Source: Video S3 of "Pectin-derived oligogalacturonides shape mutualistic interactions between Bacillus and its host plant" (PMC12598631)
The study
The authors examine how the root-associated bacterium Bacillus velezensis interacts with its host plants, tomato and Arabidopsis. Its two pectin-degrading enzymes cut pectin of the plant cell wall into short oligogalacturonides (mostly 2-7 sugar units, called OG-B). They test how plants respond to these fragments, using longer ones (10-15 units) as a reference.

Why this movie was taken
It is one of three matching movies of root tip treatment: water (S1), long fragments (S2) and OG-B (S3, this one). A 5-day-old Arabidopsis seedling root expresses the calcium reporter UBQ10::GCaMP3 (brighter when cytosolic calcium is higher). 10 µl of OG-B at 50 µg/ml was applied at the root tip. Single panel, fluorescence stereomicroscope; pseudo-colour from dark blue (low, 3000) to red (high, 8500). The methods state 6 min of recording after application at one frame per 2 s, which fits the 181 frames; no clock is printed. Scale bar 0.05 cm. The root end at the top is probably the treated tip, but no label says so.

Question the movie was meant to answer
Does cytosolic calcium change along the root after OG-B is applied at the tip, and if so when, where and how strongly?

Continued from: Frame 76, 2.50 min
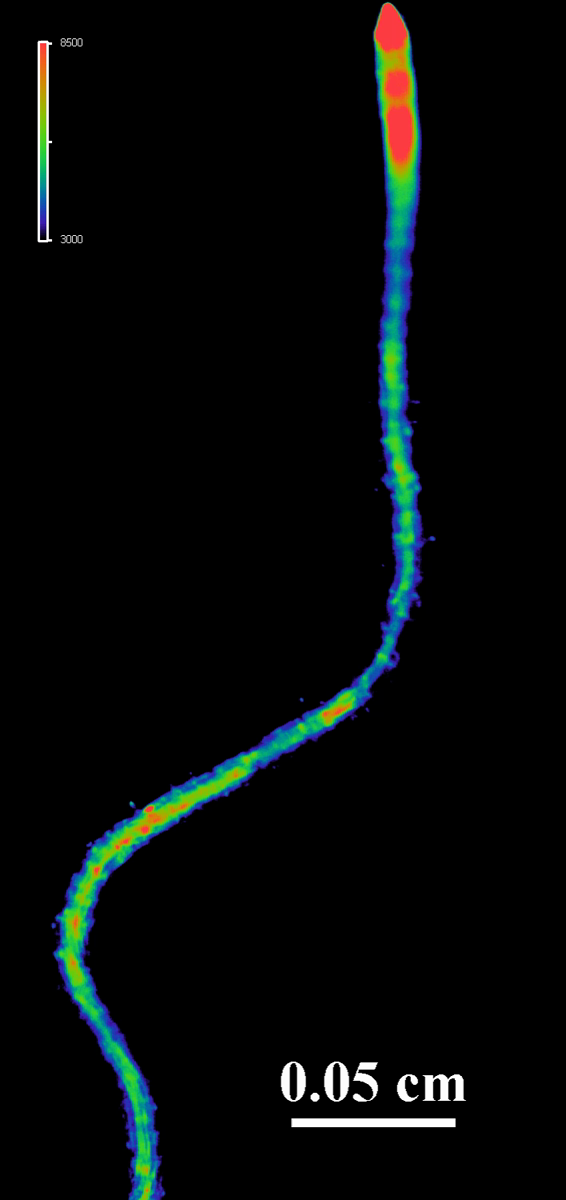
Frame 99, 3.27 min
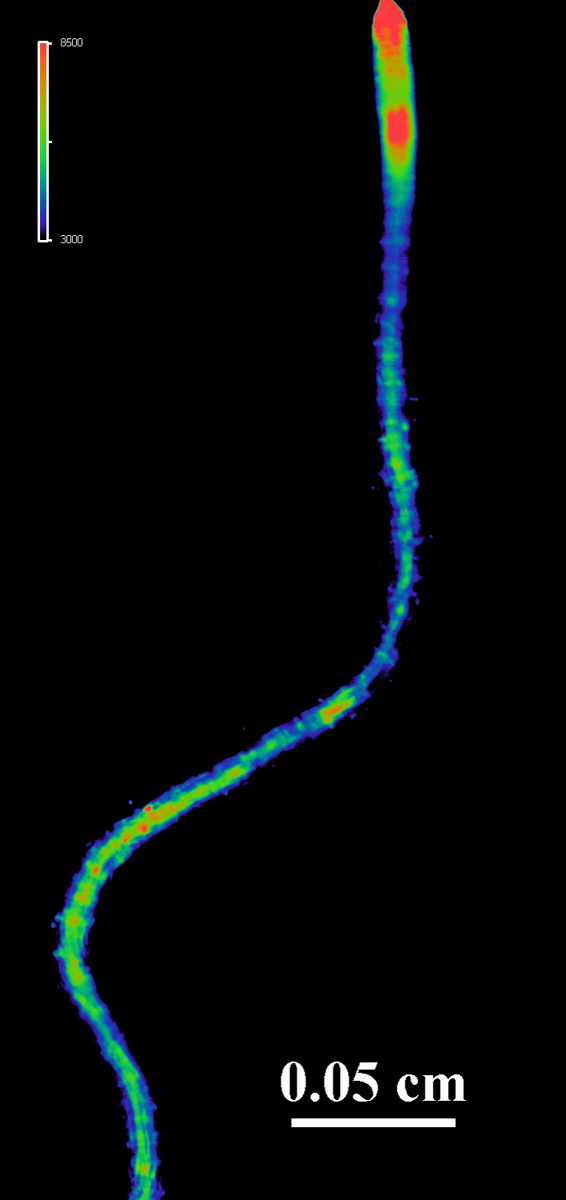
Meristem cells are now leaving their second calcium peak, so both zones of the tip are in recovery together. GCaMP3 about 0.2 to 0.3 mm behind the apex drops out of saturation within roughly 20 s, then settles near mid-scale. Cells between this patch and the cap brighten as it fades, and the highest meristem signal now lies beside the cap. The second response therefore probably also reaches these cells last, though far more slowly than the first sweep.

The transition zone stays saturated only at about 0.33 to 0.43 mm, retreating mainly at its shootward end by some 0.06 mm. Elongating cells approach the bottom of the scale, and the weak maximum near 1.1 mm keeps fading, consistent with pumps outpacing influx. The root surface there also looks crisper, so altered focus or a thinning liquid film could contribute.

In the mature root, small foci dim without advancing, which supports a stalled front. No third rise has appeared.

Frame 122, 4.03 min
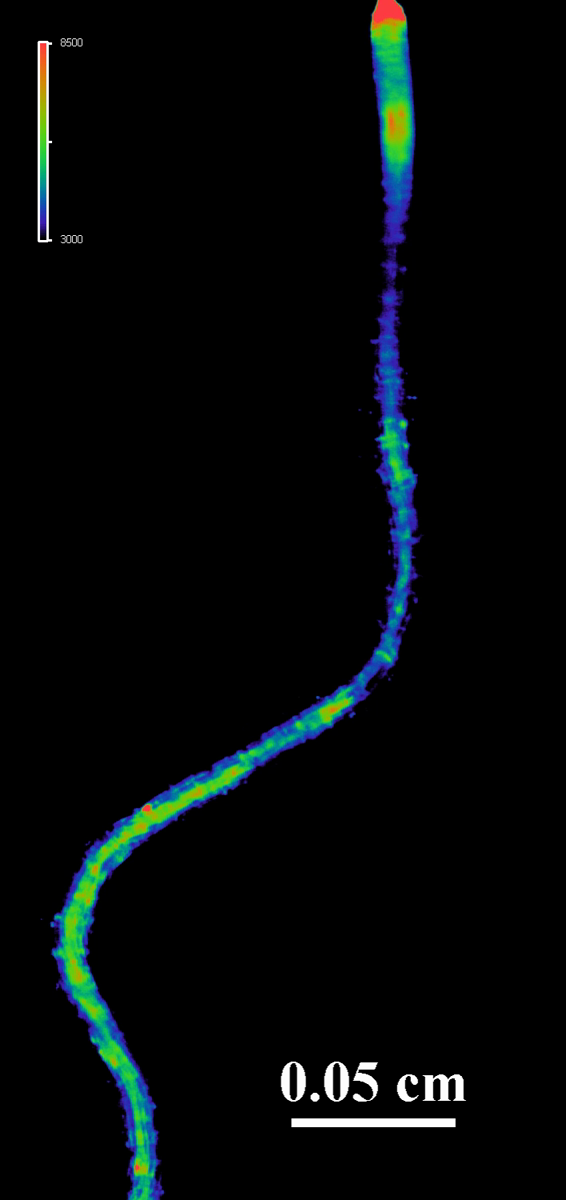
Cells throughout the root tip keep clearing calcium, and the second transient is now ending even where it lasted longest. GCaMP3 in the transition zone, about 0.38 mm behind the apex, falls gradually out of saturation over some 45 s. The meristem declines alongside it, and cells beside the cap leave saturation too, so their late rise has passed. This slow, graded fall suggests dwindling influx against steady pumping. Only the cap remains saturated, so its calcium still cannot be judged.

Elongating cells keep dimming, and some at about 0.75 to 0.9 mm drop below the display limit. That need not mean calcium below rest, since bleaching, focus or a thinning liquid film could lower an already weak signal.

In the mature root, the old focus near 2.9 mm fades further, while the stretch near 3.3 mm holds near mid-scale and a small patch near 3.75 mm brightens modestly. My "stalled front" may therefore have been too firm: weak, patchy shootward recruitment may continue, although no continuous front links these sites.

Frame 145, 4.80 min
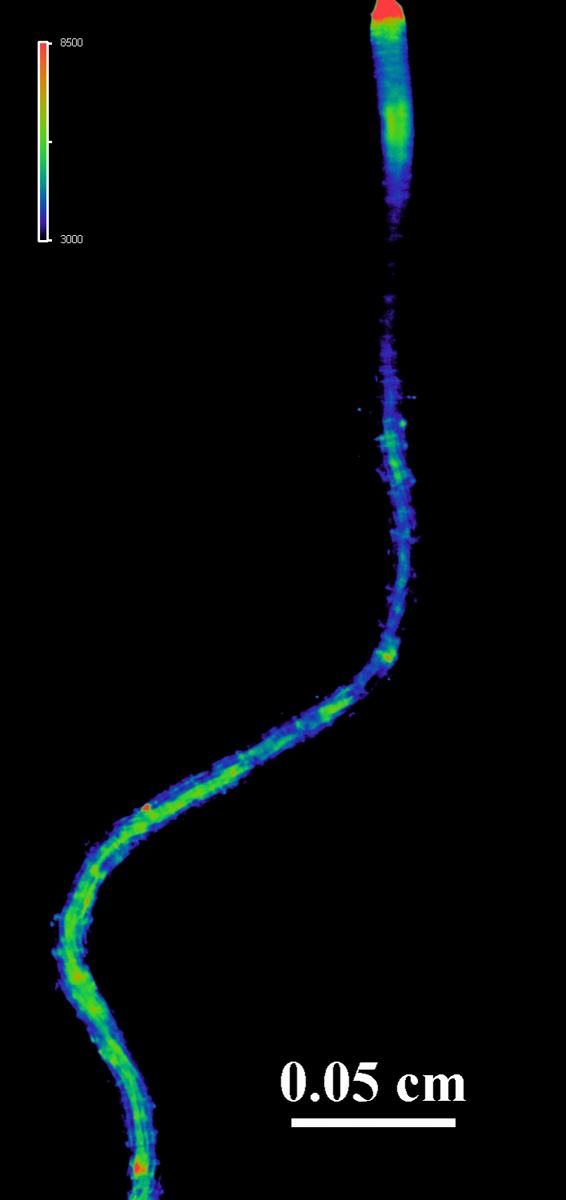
Calcium removal, or at least loss of sensor signal, continues through the whole tip, and no third rise has begun. In the transition zone, about 0.38 mm behind the apex, GCaMP3 declines smoothly from the upper scale to about the middle, and meristem cells dim with it, as expected when pumps outlast a dwindling influx. The stretch below the display limit among elongating cells grows to about 0.68 to 0.9 mm. Such a slow loss minutes after their transient, ending below the starting signal, probably reflects bleaching or focus more than further calcium export.

Against this general dimming, two small sites in the older root brighten gradually: one near 2.05 mm, in the formerly dim stretch, and one near 4.1 mm. These cells are probably raising their calcium locally. Because one site lies tipward of regions that responded minutes ago, and the tissue between them does not follow, they do not mark a single shootward wave. Scattered spontaneous or touch-related transients fit as well as delayed relay.

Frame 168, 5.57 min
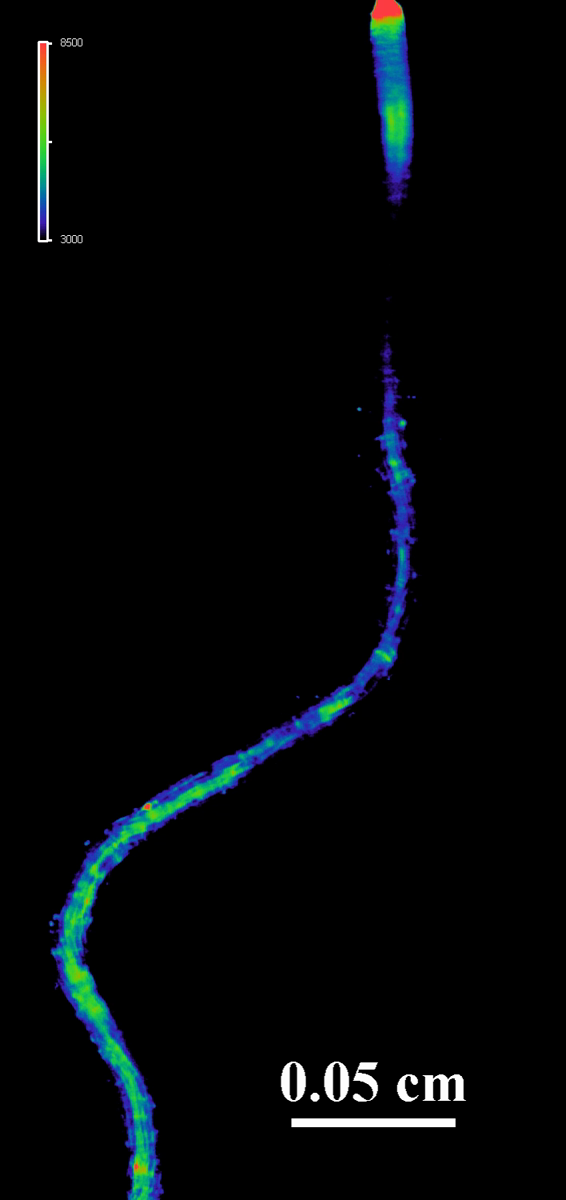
The root has returned to a quiet state, with no zone starting a new calcium rise. In the transition zone, about 0.38 mm behind the apex, GCaMP3 slips only slightly further and stays near mid-scale, so the steep part of recovery is over. What remains there may be mostly abundant sensor in dense cytoplasm.

In the elongation zone, the stretch below the display limit widens from both ends, to roughly 0.62 to 1.0 mm. These cells finished their transient minutes ago, so a slow loss like this still looks more like bleaching, drying or focus than active calcium export. Elongating cells of the water-treated root dim late in the same way, so the loss is not peculiar to OG-B.

The two late sites in the older root, near 2.05 and 4.1 mm, have stopped brightening and now dim without recruiting neighbours, the former more clearly. This supports brief local transients over a relayed wave. The cap remains saturated and uninformative.

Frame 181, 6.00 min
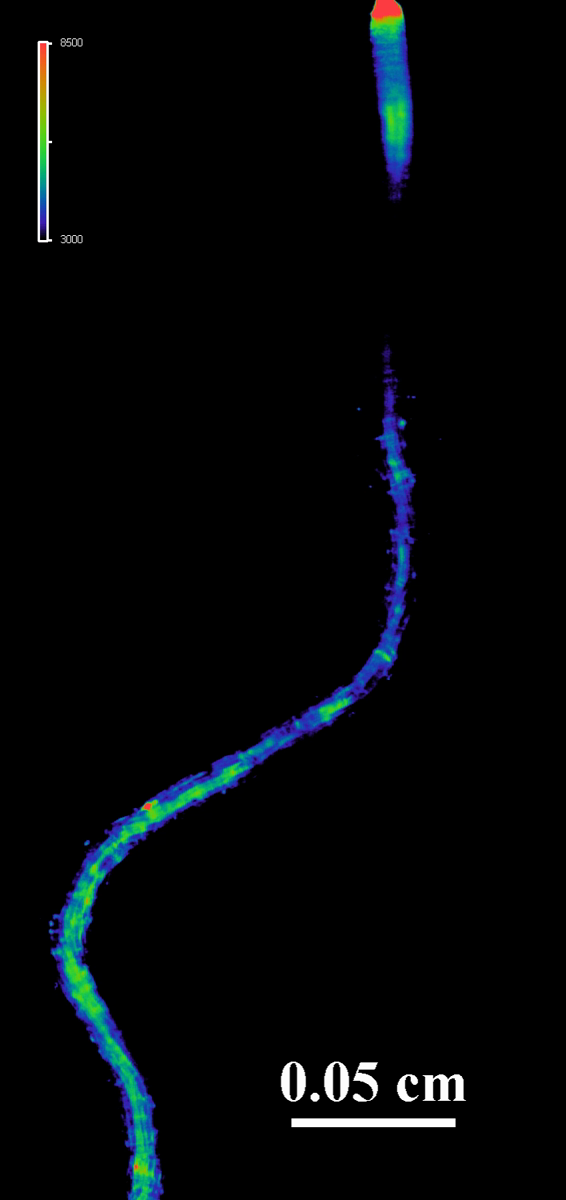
The root stays quiet to the end of the recording: no zone starts a new calcium rise, and GCaMP3 in the transition zone and meristem barely changes over the last 26 s. The stretch below the display limit among elongating cells extends slightly further, and the old maximum near 1.4 mm dims a little. Such slow loss, long after the transients, still looks more like bleaching or drying than calcium export. One tiny spot at the root edge near 2.9 mm stays close to the top of the scale, perhaps a stressed cell, but its neighbours do not follow.

Over the six minutes, the tip showed a fast calcium transient within seconds, then a slower second one over about one to four minutes. The water-treated root makes both, in the same order and at nearly the same times, so touch, osmotic change or handling probably accounts for them, and neither can be credited to OG-B. What the water root lacks is the strong activity at about 2.5 to 3.3 mm; its own slow shootward spread fades near 2 mm. With long fragments, calcium also rises far along the root and reaches farther. The delayed mature-root response is thus the better candidate for fragment perception, but one root per treatment cannot settle it.

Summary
Root cells keep cytosolic calcium low by pumping it out of the cytosol, so brief channel opening produces a large transient, which GCaMP3 reports. Within the first frames (0.03-0.07 min), calcium rose through the transition and elongation zones and at a second site about 1.0-1.4 mm behind the apex. The meristem filled last, tipward, by about 0.17 min. Elongating cells had largely recovered by 0.57 min, and the meristem was recovering at 0.77 min. A second, slower rise then built in elongating cells (about 0.8-1.5 min) and the meristem (peaking near 2.5 min) before fading by 4-5 min. In the mature root, calcium began to rise modestly at 2.2-3.0 mm within 0.3-0.4 min and strongly at 2.5-2.75 mm by 1.00 min. The active band moved shootward to about 3.3 mm by 1.73-2.0 min (about 10-15 µm/s), then broke into fading foci. By 6.00 min the root was quiet. Pumps evidently outlasted influx, though bleaching or drying probably contributed to the late dimming.

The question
Partly answered. Cytosolic calcium changes after treatment: strongly and within seconds in the tip and at 1.0-1.6 mm (0.00 versus 0.40 min), again more slowly in the tip, and later in the mature root (1.27 min), with recovery by 6.00 min. The tip response is not evidence for OG-B perception, because the water-treated root shows both transients at nearly the same times; touch, osmotic change or wetting is the likelier cause, and a drop of plain medium did this in other work (PMC7503278). The difference lies farther back: at 2.5-3.3 mm this root responds clearly while the water root does not, its slow shootward spread fading near 2 mm. The long-fragment root responds farther along still. Each movie is one root, so variation between roots could explain this. Strength is uncertain: the display saturates, GCaMP3 is not ratiometric, and the cap is saturated almost throughout. It is also unclear whether the first frame precedes application.

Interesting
1. Calcium rose in elongating cells before the meristem in both transients, in this root and in the water-treated one. Developmental stage may set channel readiness, or calcium may be relayed tipward. The order is fairly certain, the cause is not. Test: stimulate uniformly by perfusion after letting roots adapt to the liquid, using a ratiometric sensor, with and without channel blockers such as lanthanum.

2. Mature cells responded strongly at 2.5-3.3 mm, while root nearer the tip, at 1.9-2.1 mm, rose only weakly and no earlier. The band moved at about the speed of salt and osmotic waves seen in another root study (5-12 µm/s, PMC9871814). The site may be reached through inner tissues or by creeping liquid. The activity is clear, the route is a guess. Test: add a fluorescent tracer to the droplet, place an air gap between zones, and image inner cells by light-sheet microscopy.

3. The two tip transients differ in speed, yet plain water produces both, so a liquid or mechanical stimulus alone seems able to trigger a two-phase response, perhaps through a later secondary signal. I am confident of two phases and that OG-B is not required, but the link between them is a guess. Test: repeat all three treatments on many pre-wetted roots, and compare the mature-root response in mutants of candidate wall-fragment receptors.

